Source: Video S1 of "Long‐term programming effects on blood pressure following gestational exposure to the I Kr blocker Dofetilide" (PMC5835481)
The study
The authors dose pregnant Sprague-Dawley rats by gavage with water (control) or dofetilide, a class III antiarrhythmic that blocks the IKr potassium channel, once daily from gestational day 11 to 14. They examine the embryonic heart in culture and, in other litters, cardiovascular function in the adult offspring.

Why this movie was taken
It is the control example, an embryo whose mother received water; a companion video shows a dofetilide-exposed embryo. Embryos were taken 2 or 9 h after dosing, freed from the yolk sac with the amnion opened, equilibrated for 15 min in gassed medium at 37°C, and filmed on a heated stage under a dissecting microscope. The image is an ordinary colour light view in one panel, with no fluorescent marker or stain described. In the study, atria and ventricles were identified on such videos and changes in light-dark intensity were used to follow contraction; nothing is labelled in these frames. Recordings were 20 s at 30 frames per second, but many frames in this file are repeats, so its exact timing is unsure. The gestational day, time after dosing and scale are not given for this video.

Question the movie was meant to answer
What are the rate, rhythm and coordination of heart contractions in a control embryo?

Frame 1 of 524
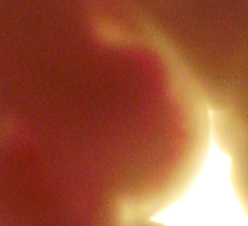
The embryonic rat heart is already a working pump at this age, pushing blood while its chambers are still being partitioned. In embryos generally, pacemaker cells at the venous inflow (sinus venosus) fire first. The impulse spreads through the atria by gap junctions, slows in the atrioventricular canal, then activates the ventricles, so atrial contraction tops up the ventricle before it ejects. In each myocyte, calcium entry drives shortening, and potassium currents end the action potential. Embryonic rat heart relies heavily on IKr for this, whereas adult rat heart depends mainly on other potassium currents, so an IKr blocker can slow or disorganise the embryonic beat. This mother received only water, so the recording should show rate, rhythm and chamber coordination with IKr unblocked.

At this moment the heart region holds a large pool of blood, where haemoglobin absorbs the transmitted light. The pool ends at a rounded, lobed border against a paler, blood-poor rim, probably myocardium with pericardial space or thin body wall. The less dense part near the curved free edge may be a ventricle and the denser part beside it an atrium, but no chamber is labelled. One frame cannot show whether either is filling or contracting; cyclic darkening and lightening will tell us.

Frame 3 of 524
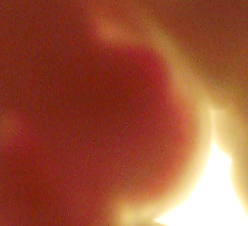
The heart is moving blood between two chambers. The denser lobe first draws in from the pale rim while the less dense chamber beside it bulges outward and darkens. In the current frame the denser lobe has already begun to expand again. Its neighbour is still full of blood, holding more than at the start, and its outer wall is still creeping outward. This is what a contracting atrium emptying into a relaxed ventricle would produce, followed by atrial refilling, probably from the veins, before the ventricle starts to eject. It supports the tentative labels in the first note: denser lobe atrium, chamber along the free edge ventricle.

In embryonic hearts generally, slow conduction through the atrioventricular canal delays ventricular activation, leaving time for this transfer; the full, still ventricle beside a relaxing atrium fits that delay. The opposite movements argue against the whole embryo simply shifting. With frame timing uncertain, I cannot measure the delay or rate, and one exchange does not establish rhythm.

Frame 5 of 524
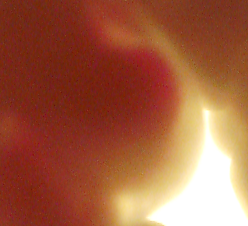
The ventricle has just ejected. The chamber along the free edge loses most of its blood, first modestly and then sharply, and is now close to its emptiest. Its blood-filled border retreats toward the atrium, and the outer contour draws inward, so this is a fairly clear systole. Calcium-driven shortening of the ventricular myocytes probably squeezes blood toward the outflow tract, which I cannot identify here. The pale rim widens as the chamber empties, which fits a thickening myocardial wall, though pericardial fluid filling the vacated space could add to it.

Meanwhile the atrium keeps swelling and its rounded edge pushes further outward, so it is relaxed and filling while the ventricle contracts. The blood probably arrives from the veins. In embryos at this stage, endocardial cushions usually act as primitive valves at the atrioventricular canal, but some backflow from the ventricle could look similar. Atrial emptying followed by ventricular emptying is the order expected of coordinated conduction; repeated beats must show whether it holds.

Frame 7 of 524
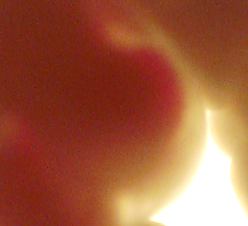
The ventricle has stopped ejecting and is probably just starting to relax, while the atrium above it fills toward its maximum. The chamber along the free edge stays pale and blood-poor, but its outer contour has eased outward a little while the tissue across the gap holds still, so the heart wall itself moved. Early relaxation could explain this, but so could the swelling atrium pushing on its neighbour, because little blood has clearly returned to the ventricle.

The atrium's dense border bulges further outward and down toward the ventricle, and the groove at its upper margin looks sharper, consistent with continued venous filling. In myocytes generally, relaxation follows once potassium currents, including IKr in the embryo, repolarise the membrane and calcium is removed from the cytosol. The movie shows only the mechanical outcome. The atrium now holds the blood for the next transfer; a second atrial contraction would complete the first cycle we can follow.

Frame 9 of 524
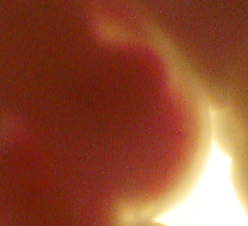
The atrium contracts again and refills the ventricle, completing the first cycle we can follow. Transfer starts gently, as the atrial side wall draws in slightly and a little blood tints the ventricle, then most of the change comes in one step. The atrial border pulls well back from the pale rim, its upper groove shifts inward, and a notch now separates it from the ventricle, which fills with blood almost to its free edge.

The ventricular wall also stretches outward and the rim thins, the reverse of systole, so its myocytes must have relaxed enough to accept blood. The gentle start may be passive filling, and the fast step is probably the atrial kick. In embryos generally, the stiff ventricle depends heavily on that kick.

The same order, atrium then ventricle filling, has now occurred twice, supporting one-to-one coordination so far. Rate stays unmeasured because repeated frames make the interval unreliable, and the ventricle has yet to eject this second load.

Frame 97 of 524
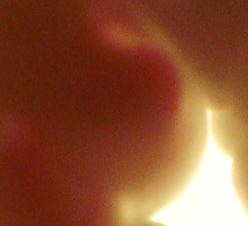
The heart has kept the same two-chamber pump cycle for eleven more beats, with no visible loss of filling or emptying. At this moment the ventricle is relaxed and at the end of its blood-poor pause: it is pale but has just begun to darken again, while the atrium is distended and on the verge of its next contraction, with its lower edge perhaps already drawing in. In the beat just completed, the atrium drew in and the ventricle filled to about the same extent as in the previous note. The ventricle then ejected as the atrium refilled. Ventricular filling was abrupt, whereas emptying was more drawn out and ended in a brief blood-poor pause.

Each of the eleven atrial contractions since the last note was followed by one ventricular filling and emptying, at intervals of about 6.4 to 8.7 frames. This order fits a venous pacemaker driving one ventricular activation per atrial one through the delaying atrioventricular canal. Repeatable emptying suggests the myocytes repolarise and clear calcium fully between beats, as expected with IKr unblocked, though neither voltage nor calcium is recorded. No beat is dropped, but uneven frame timing blurs small differences in interval.

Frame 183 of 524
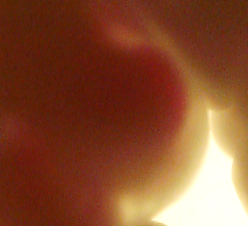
The heart keeps its atrium-to-ventricle sequence through eleven further beats, with no visible drift in the size or order of its movements. In the latest beat the atrium draws in slightly, then sharply. The ventricle fills almost to its free edge, and a groove appears between the chambers. The ventricle then empties more gradually as the atrium refills. Now the atrium is at its fullest for this beat, just before its next contraction. It bulges further than in the last note, where the atrium may already have begun to draw in; a slow outward drift shared with neighbouring tissue adds a little.

The ventricle stays mostly blood-poor even as its outer contour eases outward from its tightest point. Only about a sixth of its darkening typically comes before the atrium contracts, which strengthens the earlier suggestion that this ventricle relies on the atrial kick. Slow passive filling of a stiff embryonic wall probably explains this, though thin layers of blood may be hard to see.

Each of the eleven atrial contractions was followed by one ventricular emptying, with no dropped or extra beat, consistent with intact atrioventricular conduction and timely repolarisation.

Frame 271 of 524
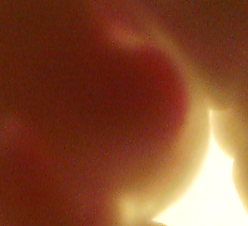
The heart remains in the same steady pumping state about halfway through the recording, with no visible weakening or loss of sequence over eleven more beats. In the latest beat the atrium draws in slightly, then sharply, and the ventricle fills abruptly almost to its free edge. The ventricle then empties over a longer stretch as its outer wall tightens and eases. The beat ends where it began, with a full atrium above a blood-poor ventricle. The atrium's edge lies marginally further out than in the last note, but the ventricular wall and neighbouring tissue have drifted out by a similar amount, so it does not show fuller filling.

Atrial refilling starts before the ventricle ejects: in the latest beat the atrial edge bulges back part of the way while the ventricle is still full and its wall stretched, and it goes on refilling through ejection. Atrial relaxation and venous pressure therefore probably start the refill. The contracting ventricle may help later by pulling the atrioventricular junction downward, as in mature hearts, but it cannot account for the beginning. Sustained strokes suggest the myocytes' energy supply and calcium handling are holding up. Atrial and ventricular cycles match one to one throughout this stretch, at about eight frames each.

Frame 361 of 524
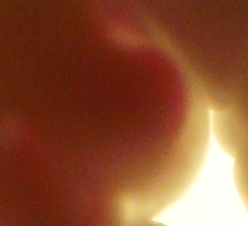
The heart keeps the same pumping pattern, with no visible decline in stroke or change in sequence about two thirds of the way through the recording. In the latest beat, the atrium again draws in slightly, then sharply, as blood reaches almost to the ventricle's free edge. The ventricle then empties more gradually while the atrium refills, returning to a full atrium and a blood-poor ventricle. The atrium is marginally less distended than in the last note, within the range expected from a small phase difference.

Repeated filling to a similar extent also suggests that venous return is holding up. Outside the uterus, the embryo has lost placental exchange with its mother, so the heart is probably recirculating its own blood; a large leak or progressive pump failure should alter filling or emptying. The beat probably arises from the heart's own pacemaker cells, since the embryonic heart generally beats before it has functional innervation. Twelve atrial contractions in this stretch produced twelve ventricular beats with no pause or skipped beat; intervals ranged from about 6.5 to 8.7 frames, a scatter that frame sampling could largely explain.

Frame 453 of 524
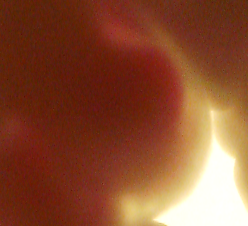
The heart is still pumping atrium to ventricle in the same order near the end of the recording, with no visible loss of stroke. In the latest beat the full atrium draws in, a notch forms between the chambers, and blood rapidly fills the ventricle almost to its free edge. The ventricle then empties more gradually while the atrium refills. It is now late in ejection and slightly earlier in the cycle than in the last note, so the smaller atrial bulge reflects phase rather than poorer filling.

As the ventricle empties, its blood-filled margin fades into a broad pale band, while the refilling atrium keeps a crisper edge. The ventricle may be squeezing blood from between the spongy muscle ridges, or trabeculae, that typically line embryonic ventricles, whereas the atrial wall is thinner. Wall curvature and focus could also blur that margin.

Twelve atrial contractions since the last note were each followed by one ventricular beat, so one-to-one atrioventricular coordination is sustained without a dropped beat.

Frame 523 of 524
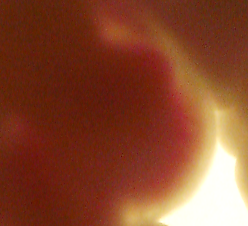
The heart ends the recording with its ventricle loaded and about to eject, or only just beginning to. In the latest beat the full ventricle empties over several steps while the atrium refills and bulges. The ventricle stays blood-poor for a short pause, then the atrium draws in slightly and then sharply, and blood rushes in almost to the ventricle's free edge. The ventricle now holds that load with its wall stretched outward and its rim thin, while the notch persists beside an atrium that has only begun to bulge back. The contrast with the last note is therefore one of phase.

The ventricle is about as full as it was one beat earlier, so filling has not weakened. This full state, which typically lasts about two frames per beat, may reflect atrioventricular conduction delay, with the atrium already relaxing before the ventricle shortens, although the early build-up of ventricular force would look the same.

Across the whole recording, all 68 atrial contractions were paired with a ventricular filling, with no dropped or extra beat. The cycle averaged 7.8 frames, so the rate is about 200 per minute if the file spans the full 20 s. This control alone cannot show how much of that order depends on IKr.

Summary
The embryonic rat heart works as a two-step pump: the atrium loads the ventricle, then the ventricle ejects while the atrium refills. In embryos generally, a venous pacemaker and slow atrioventricular conduction set this order. Blood absorbs light, so each chamber darkens as it fills; the chamber names are my inference, supported by the companion video, where a round, thick-rimmed chamber at the free edge alternates with a denser one. The ventricle was loaded by about frame 3, emptied by frame 5, was blood-poor at frame 7 and reloaded by frame 9. The same cycle recurred throughout: 68 atrial contractions, each paired with one ventricular filling, and the recording ended at frame 523 with the ventricle full. The ventricular stroke stayed nearly constant. The overall darkening in the first frames also affects tissue outside the heart and is probably an exposure change, and the slow outward shift of the heart also involves neighbouring tissue, so neither indicates dilation. Membrane voltage, calcium and IKr were not recorded.

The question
The movie answers most of it. Coordination is one to one across the whole file: no atrial contraction lacks a ventricular filling and no extra beat appears. The ventricle typically stays full for about two frames after the atrium empties, consistent with an atrioventricular delay. The rhythm is regular: the interval averages 7.8 frames, with a scatter of about 9% (6.1–8.8 frames), much of which may come from coarse or uneven frame timing. The dofetilide companion shows intervals of roughly 10–19 frames, so marked irregularity would be visible by the same approach. The rate is about 200 per minute if the file spans the full 20 s, or about 230 if its frames are truly 1/30 s apart. One control, even beside one exposed embryo, cannot establish the effect of blocking IKr.

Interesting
The ventricle fills mostly in one abrupt step as the atrium contracts; only about a sixth of its darkening comes beforehand (frames 7–9 and later beats). It may be too stiff to fill passively and so depend on the atrial kick. I am moderately sure. High-speed Doppler of atrioventricular inflow, or pacing the ventricle without atrial contraction, would test this.

The atrium starts refilling while the ventricle is still full, before ejection (frames 2–3, 265–266), and continues through ejection. In most beats its edge regains roughly two fifths of its movement by then. Atrial relaxation and venous pressure probably start the refill; ventricular pull on the atrioventricular junction, or backflow through the cushions, could contribute only later or in part. The timing is clear; the cause is a guess. Tracking the junction and blood cells by fast optical coherence tomography would separate these.

The ventricle's side blood margin fades during emptying, becoming about twice as broad as when full, while the full atrium keeps a crisper edge (frames 7, 97, 361). Blood may be squeezed from between trabeculae. I am not very sure, because focus and wall curvature could look similar. Imaging labelled blood and myocardium through a beat, then sectioning the same heart, would test it.

